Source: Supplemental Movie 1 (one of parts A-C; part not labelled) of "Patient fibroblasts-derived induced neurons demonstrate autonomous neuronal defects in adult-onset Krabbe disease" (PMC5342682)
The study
The authors convert skin fibroblasts from healthy people and from two patients with adult-onset Krabbe disease (mutations in GALC, a lysosomal enzyme) directly into induced neurons (iNeurons), by lentiviral shRNA against PTBP1, and compare the cells.

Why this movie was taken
To follow mitochondria in live iNeurons. Cells were transfected with Mito-GFP (green, labels mitochondria) two days before imaging. They were also incubated with Lysotracker-Red for lysosomes, but only a green signal is seen in the two frames supplied (printed label W=523). The supplemental movie has three parts: a healthy control, patient KD1 and patient KD2. The file carries no label saying which part it is, so the genotype is unsure. Single panel, DeltaVision fluorescence microscope, one frame every 3 s for about 3 min (61 frames; printed clock 0 to 2 min 59.8 s). Scale bar 15 µm.

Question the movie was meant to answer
What shape and distribution do the mitochondria have in the iNeuron processes, and how, if at all, do they move or change over the three minutes?

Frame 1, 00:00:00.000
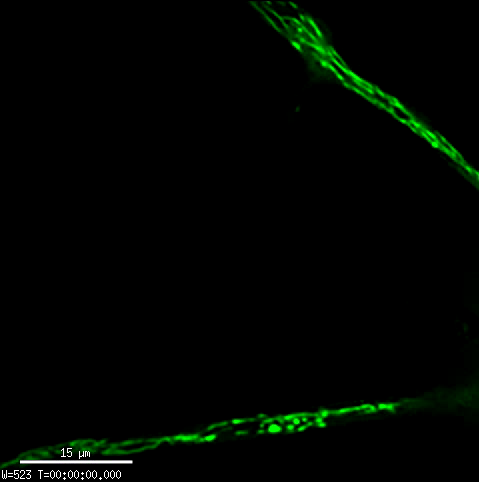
These are fibroblasts converted to neuron-like cells by knocking down PTBP1, an RNA-binding protein that represses neuronal splicing. Their mitochondria, marked by Mito-GFP, must supply ATP and buffer calcium along thin processes. In neurons generally, kinesin and dynein carry mitochondria along microtubules, docking proteins hold many of them still, and fusion and fission set their length. GALC breaks down galactolipids in lysosomes, so the comparison asks whether its loss also disturbs mitochondria; whether these cells are control or patient is unknown.

At the start, two processes hold their mitochondria in different states. The upper one carries long, smooth tubules running side by side along its axis and splaying where the process widens, probably toward a cell body. This suggests fusion outweighs fission there and that microtubules align the tubules, though overlap hides where individual mitochondria end. The lower process keeps tubules along much of its length, but its middle holds a cluster of rounded mitochondria, the largest about 1.5 µm across. They could reflect local fission, swelling or stress, including from transfection, or tubules seen end-on. The signal's fade at one end may only mean the process leaves focus. One frame cannot show which mitochondria move.

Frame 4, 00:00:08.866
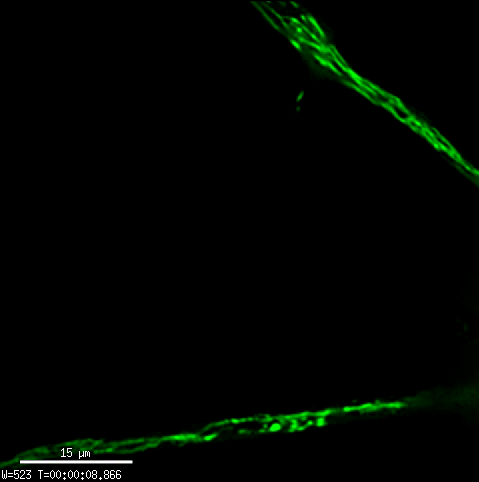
A mitochondrion appears outside the upper process and moves fast: it is first seen dim and blurred against the flank of the process at 6 s, and by 9 s lies as a sharp rod about 1.5 µm long, 2.5 µm further out. That is roughly 0.8 µm/s, within the range of motor-driven runs in other neurons, where over a quarter of retrograde axonal runs averaged 0.5 µm/s or more (PMC9025594). It nears a spot that stays put, and may ride a microtubule in a thin branch that Mito-GFP cannot show. But the rod lies only roughly along its path and sharpens as it goes, so labelled debris drifting into focus would fit too; two positions cannot decide.

Most of the network holds still by comparison. The upper tubules keep their alignment, though near the splay one tubule that looked continuous now seems to end; sliding, fission or a focus change could each do this. In the lower process, the tubule at the fading end reaches about 1 µm further, gradually, consistent with slow pulling along the axis. The rounded cluster stays in place; its largest member looks slightly smaller, which may be focus.

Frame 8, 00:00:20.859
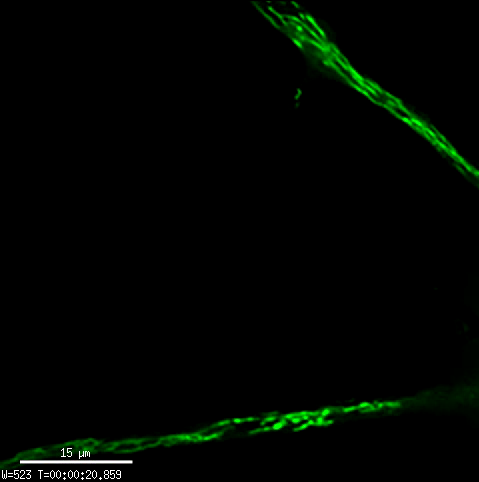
The lower process's rounded mitochondrial cluster is remodelling into a more tubular network. Between about 9 and 15 s, a thin tubule 3–4 µm long becomes visible extending back from the largest rounded mitochondrion, and the oblique chain beyond it, already partly tubular at 3–9 s, smooths into a tubule that persists to 21 s. Motors could be drawing out membrane along microtubules, or mitochondria could be fusing end to end; folded tubules could also be rotating into the focal plane. The upper process stays sharp, so a whole-field focus shift is unlikely. Such fast recovery of tubular shape weakens the idea that the whole cluster is fixed fragmentation or swelling. The largest member narrows by about a quarter between 9 and 18 s while its tail lengthens, which would fit membrane being drawn from it, though it stays oval.

The isolated mitochondrion has stopped its fast run. It dips toward the nearby spot, pulls back and bends, with little net travel. This suggests a paused or tethered organelle, perhaps with opposing motors, and makes free-drifting debris less likely. The upper tubules remain aligned, with only small local shifts.

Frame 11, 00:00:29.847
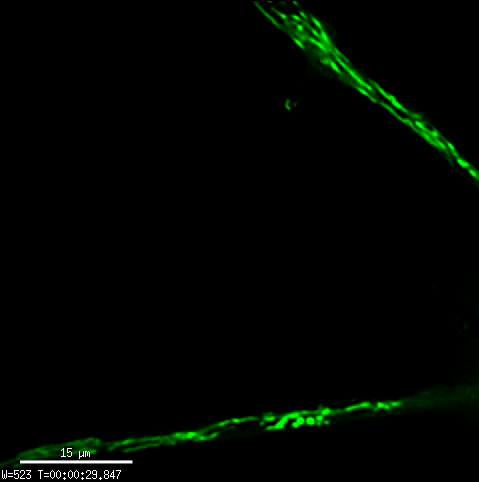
Mitochondria in both processes become more segmented at the same time. In the narrow part of the upper process, smooth parallel tubules give way between about 21 and 27 s to thicker segments with clearer gaps, ending in two oval pieces by 30 s. In the lower cluster, the oblique tubule breaks up over the same seconds and two round mitochondria, each a little over 1 µm wide, lie in a row by 30 s. The body that was largest at the start does the reverse: with its tubule it becomes one stout, oblique mitochondrion. Fission could produce the segments, as could pearling, in which tubules bead without dividing; calcium loading can trigger pearling within seconds elsewhere (PMC13627768). Two separate processes changing together points to a shared cause, either a common stress such as calcium or light, or a small focus jolt that changes the view. Nothing here separates these.

The isolated mitochondrion swings around its stationary neighbouring spot, shifting about 2 µm in 9 s, mostly before 27 s, then curls. It may be tethered there, or both may be parts of one bent organelle; this pivoting weakens the case for a straight microtubule track and makes a loose fragment plausible again.

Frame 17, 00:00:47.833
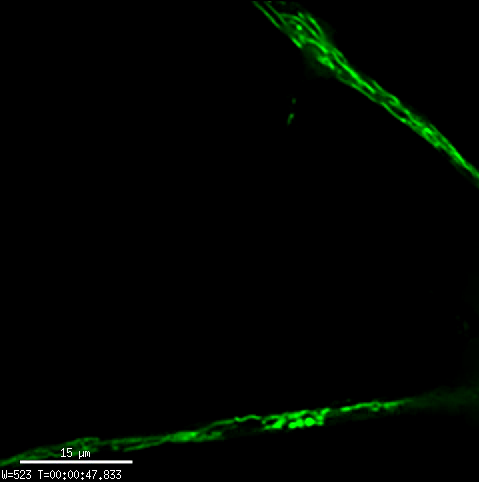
The upper process's mitochondria return to long, smooth tubules, so the segmentation noted at 30 s was probably transient pearling or a change of view, not lasting fission. The two oval pieces in its narrow part blend together by about 36 s, and continuous parallel tubules lie there from 39 s on. Separate divisions followed by matching fusions within 9 s seem less likely, though single events remain possible.

The lower process's mitochondria behave differently by location. Toward its fading end, beaded pieces give way to a thinner tubule with a small loop, while the cluster keeps a row of round mitochondria throughout. Those probably are truly rounded, perhaps locally stressed or swollen, rather than briefly beaded.

The isolated mitochondrion closes onto its neighbouring spot by 36 s, swings about 2 µm further from the upper process by 39 s, then holds, elongated. A motor-driven burst along an unseen thin branch or a loosely tethered fragment would each fit.

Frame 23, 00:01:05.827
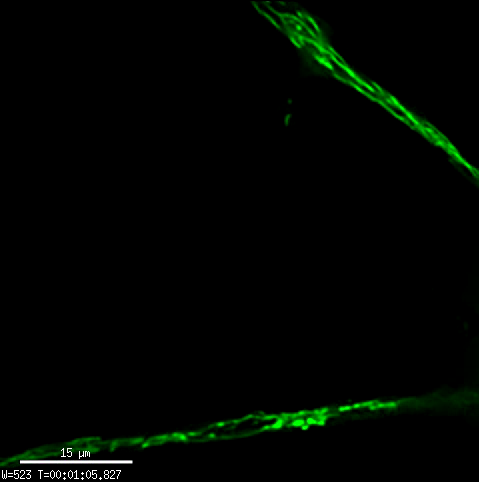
The lower process's mitochondria rearrange beside the cluster while the cluster itself stays put. From about 51 to 57 s a thin tubule becomes visible along the process's lower edge, reaching roughly 9 µm from the cluster, and it persists to 66 s. Growth over that distance would require more than 1 µm/s, so an existing tubule probably slid or rotated into focus, perhaps as the process shifted slightly. The tubule along the opposite, upper edge beads from 54–57 s and is still beaded at 66 s, and the hazy stretch farther along resolves into short segments. Pearling, fission or refocusing could explain these changes.

The cluster's rounded members shuffle, a small one bulging below the row by about 60 s, but they do not recover tubular shape. This supports lasting local rounding without showing its cause.

The isolated mitochondrion moves independently of its neighbouring spot. Between 57 and 60 s it swings almost 1 µm outward, to about 3 µm from the spot, tilts the other way and dims, then returns and brightens by 66 s, while the spot keeps its place and brightness. It therefore probably tips out of focus by itself rather than riding a shared support. The upper process keeps its aligned tubules.

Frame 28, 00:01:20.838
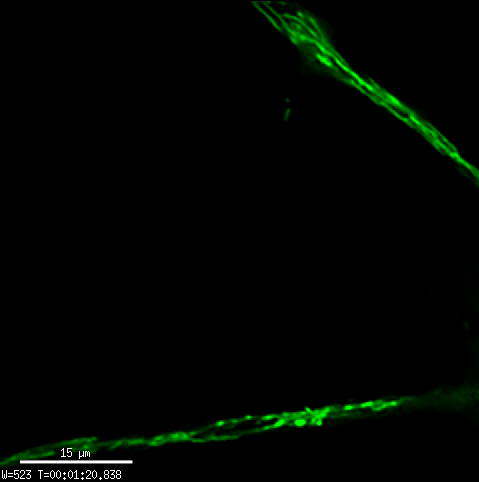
The lower process's mitochondria continue to change shape without long-range transport. Beside the cluster, the tubule along the upper edge is still beaded: its swellings soften near 72 s, then stand out again from 75 to 81 s. The main swelling is where it was at about 57 s and faint links remain between neighbours, which fits pearling better than completed fission, though neither is proven. The opposite, lower-edge tubule stays mostly smooth and brightens, so a signal acting equally on every mitochondrion in the process seems unlikely.

Within the cluster, the rounded row opens up and its largest member, about 1.5 µm across, stands clear from 75 s on. At 81 s a short, oblique rod appears above it; one frame cannot separate an emerging tubule from one turning into focus. Lasting rounding and ongoing remodelling therefore coexist.

The isolated mitochondrion straightens and moves about 0.6 µm nearer its neighbouring spot, which barely shifts. The two again move separately, though a flexible tether between them remains possible. The upper process's tubules stay aligned, with small lateral shifts.

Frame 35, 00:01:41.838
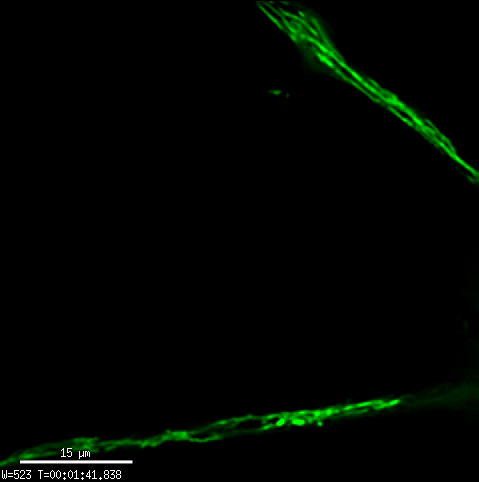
The beaded mitochondrion along the lower process's upper edge regains tubular form after roughly 40 s, while rounded members persist in the cluster. Its swellings are still strong at 93 s, but between 96 and 102 s a smoother tubule takes over the same path; the beaded stretch toward the fading end smooths over the same period. Recovery in place strengthens reversible pearling over completed fission. However, the lower-edge tubule opposite dims by about half between 81 and 99 s, so a slow roll of the process through the focal plane may contribute. The largest rounded member stays round, and the short oblique rod is lost after about 87 s, so it gives no evidence of a lasting new tubule.

The isolated mitochondrion closes onto its neighbouring spot by 84–87 s, then crosses more than 2 µm in 3 s to curl into a hook on its other side, and straightens by 102 s, pointing away from the upper process. This step is as fast as its first but in a different direction. It ends over 3 µm from its 81 s position but still under 2 µm from the spot. Such pivoting favours a flexible tether, or one bent organelle, over directed microtubule transport.

The upper process's tubules stay aligned, with small local rearrangements.

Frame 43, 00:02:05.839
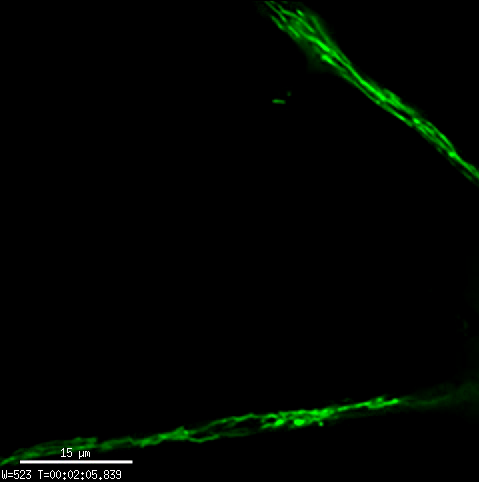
The isolated mitochondrion keeps turning without being carried away. It swings from lying roughly flat to upright between 102 and 105 s. Then from about 111 to 126 s it rotates back through an oblique angle, partly curved at first, while its centre barely moves. Throughout it stays about 1.4–1.7 µm from its neighbouring spot, which shifts only slightly. A rod of about 1.5 µm turning crosswise does not fit the thin branch guessed earlier; a wider unlabelled patch of cytoplasm or a surface-bound cell fragment is more likely. Free in water, such a rod should tumble and drift faster, so something probably restrains it.

The main networks hold their arrangement. Upper-process tubules stay aligned, with local shifts in the splay. In the lower process the recovered upper-edge tubule remains largely smooth, so its recovery lasts more than 20 s. Rounded cluster members persist in place, supporting stable local rounding; toward the fading end, one of two parallel tubules dims, perhaps by leaving focus.

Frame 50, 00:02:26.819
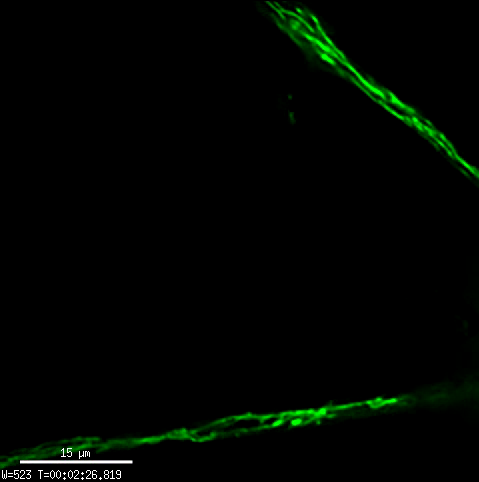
The lower process keeps its two mitochondrial states side by side, with slow reshaping inside the cluster. The largest rounded member barely moves, while its neighbour, still short and stout at 126 s, lies as a longer, oblique body of about 2.4 µm by 132–138 s, leaving a clearer gap below the upper-edge tubule. Followed back through the earlier frames, this neighbour is probably the body that was largest at the start, so an early rounded mitochondrion has elongated. Partial fusion, stretching or rotation could each do this. The upper-edge tubule stays continuous, so its recovery from beading now exceeds 45 s. The opposite strand sharpens from a hazy patch into a thin, uneven tubule, probably by shifting focus.

The isolated mitochondrion swings from flat to nearly upright by 132 s, hooks in place, then moves more than 1 µm away from its neighbouring spot in the last 3 s, dimming as it probably leaves focus. Now about 2.7 µm from the spot, it is again as dim as at 60–63 s, when it lay about 3 µm away on the same side and leaned the same way. It may thus be returning to a place within reach of a long, slack tether; a single bent organelle looks less likely.

Upper-process tubules stay aligned, without net transport.

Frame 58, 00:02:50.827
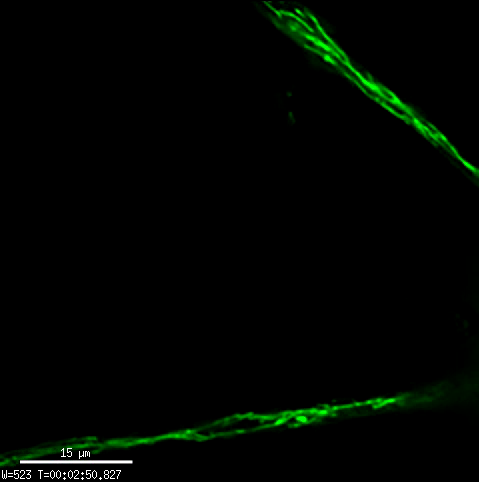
The isolated mitochondrion has come to rest. After two minutes of swinging and hooking it stays upright and dim, with little displacement over 24 s and about 3 µm from its neighbouring spot, in nearly the pose it held at 60–63 s. It was therefore not being carried away in the last step before 147 s; it has probably caught on something or settled against a surface just out of focus. Stopping without a visible destination still argues against sustained motor transport.

In the lower process, the largest rounded mitochondrion changes outline and shifts. A short piece beneath it joins it visually at 162–165 s, making a body about 2 µm long, and is separate again by 168 s; brief contact, overlap or a transient fusion would each fit. It ends about 0.8 µm closer to the upper-edge tubule and toward the fading end. Such slow movement suggests loose confinement within the cluster rather than rigid docking. The upper-edge tubule remains continuous, now more than 70 s after recovering from beading. The uneven strand along the lower edge becomes a nearly continuous tubule linking the cluster to the still-hooked tubule beyond it, by sliding, fusion or refocusing.

Upper-process mitochondria still run lengthwise. Some lumpy stretches thin into parallel strands and a narrow gap opens between neighbours, consistent with local sliding, though focus could contribute.

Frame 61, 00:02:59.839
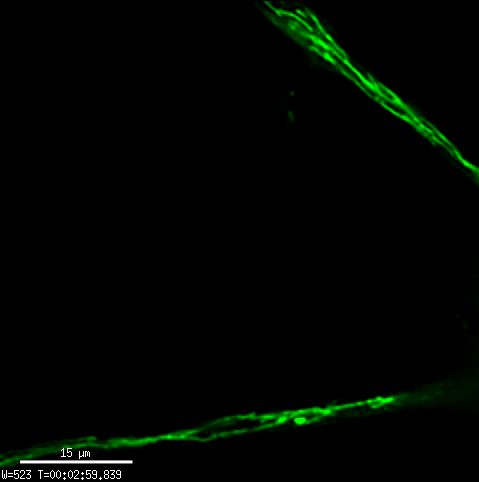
The lower process's cluster ends the movie with one main rounded mitochondrion among tubules and elongated neighbours, so most of its rounding is no longer visible. A short piece beneath that body is distinct until about 174 s, then can no longer be separated from it by 177 s, leaving one bright oval mitochondrion about 1.5 µm long. Fusion could do this, but so could one organelle sliding over another; mixing of their contents cannot be seen. Its slight shift back toward the lower edge weakens the earlier hint of net movement and supports loose confinement. The upper-edge and lower-edge tubules both stay continuous, and the hooked tubule beyond the cluster opens into a single smooth curve.

The isolated mitochondrion remains upright and dim, almost 3 µm from its neighbouring spot, so its rest has outlasted 30 s. Upper-process tubules stay aligned.

Over three minutes, most mitochondria here form long, axial tubules that reshape locally, sometimes reversibly, without clear sustained transport. Without a known genotype, the local rounding cannot be attributed to GALC deficiency.

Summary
These PTBP1-knockdown iNeurons hold most of their mitochondria as long tubules along the axis of each process, probably aligned on microtubules and kept long by fusion. The upper process keeps this arrangement for three minutes; it segments between about 21 and 30 s, at the same time as the lower cluster, and is smooth again by 39 s, more like pearling or a change of view than lasting fission. The lower process begins with a cluster of rounded mitochondria, the largest about 1.5 µm across. That body joins its tubule by 27–30 s and ends as an oblique, elongated mitochondrion. A different rounded body, from the row that formed at 30 s, stays 1.5–1.7 µm long from about 57 s and is the main one left at 180 s, apart from brief contact with a short piece at 162–165 s. So the cluster's rounding largely, not wholly, resolved. A neighbouring tubule is beaded from about 57 to 93 s and smooth by about 100 s. An isolated mitochondrion outside the processes makes several fast steps in different directions, pivots for two minutes and rests from about 150 s. Sustained transport is never clear.

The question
The movie answers partly. Shape and distribution are clear: long parallel tubules splay where the upper process widens (0, 126 and 180 s), while rounded and tubular mitochondria coexist in the lower process (0, 30 and 81 s) until tubules predominate (180 s). Movement is mostly local sliding, bending and reversible beading. The isolated body's early step of about 0.8 µm/s recurs at 36–39 and 87–90 s in other directions, so it is not one directed run; in other neurons static mitochondria also wobble by a few microns (PMC9025594). Overlap, 3 s sampling and one focal plane leave fission, fusion and slow transport unresolved. Lysosomes are not shown here, but the companion Lysotracker recordings of this same field place them mainly toward the fading end and between the tubules beside the cluster, with little signal on the large rounded mitochondria and none on the isolated body. The paper's legend describes elongated strings in the control and fragmentation or accumulation in patients. This cell is the third set in file order and KD2 is listed third, which is only a hint; one cluster in one field cannot test the effect of GALC mutation.

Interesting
1. The upper-edge tubule beside the cluster beads in place for about 40 s, then smooths. This could be reversible pearling, which calcium entry can cause within seconds (PMC13627768); light can bead fibroblast mitochondria reversibly too, though reported with red mitochondrial dyes and not a green one (PMC11853634). The lower-edge tubule dims during the recovery, so focus may contribute. I am moderately sure of the shape change, unsure of the cause. Test: fast z-stacks with a calcium reporter and varied light dose, plus matrix photoactivation to check continuity.

2. Both processes segment together between 21 and 30 s. This suggests one shared cause, either a signal or stress reaching both, or a focus jolt. I am confident of the coincidence, unsure of the cause. Test: z-stacks with a fixed focus reference and a calcium reporter.

3. The isolated body pivots within about 3 µm of a nearby spot and comes to rest in nearly the pose it held at 60–63 s. It may sit in unlabelled cytoplasm on a slack tether, or be a cell fragment bound to a surface. I am confident it pivots, but unsure it is a working mitochondrion. Test: a membrane marker, a potential dye and microtubule labelling.

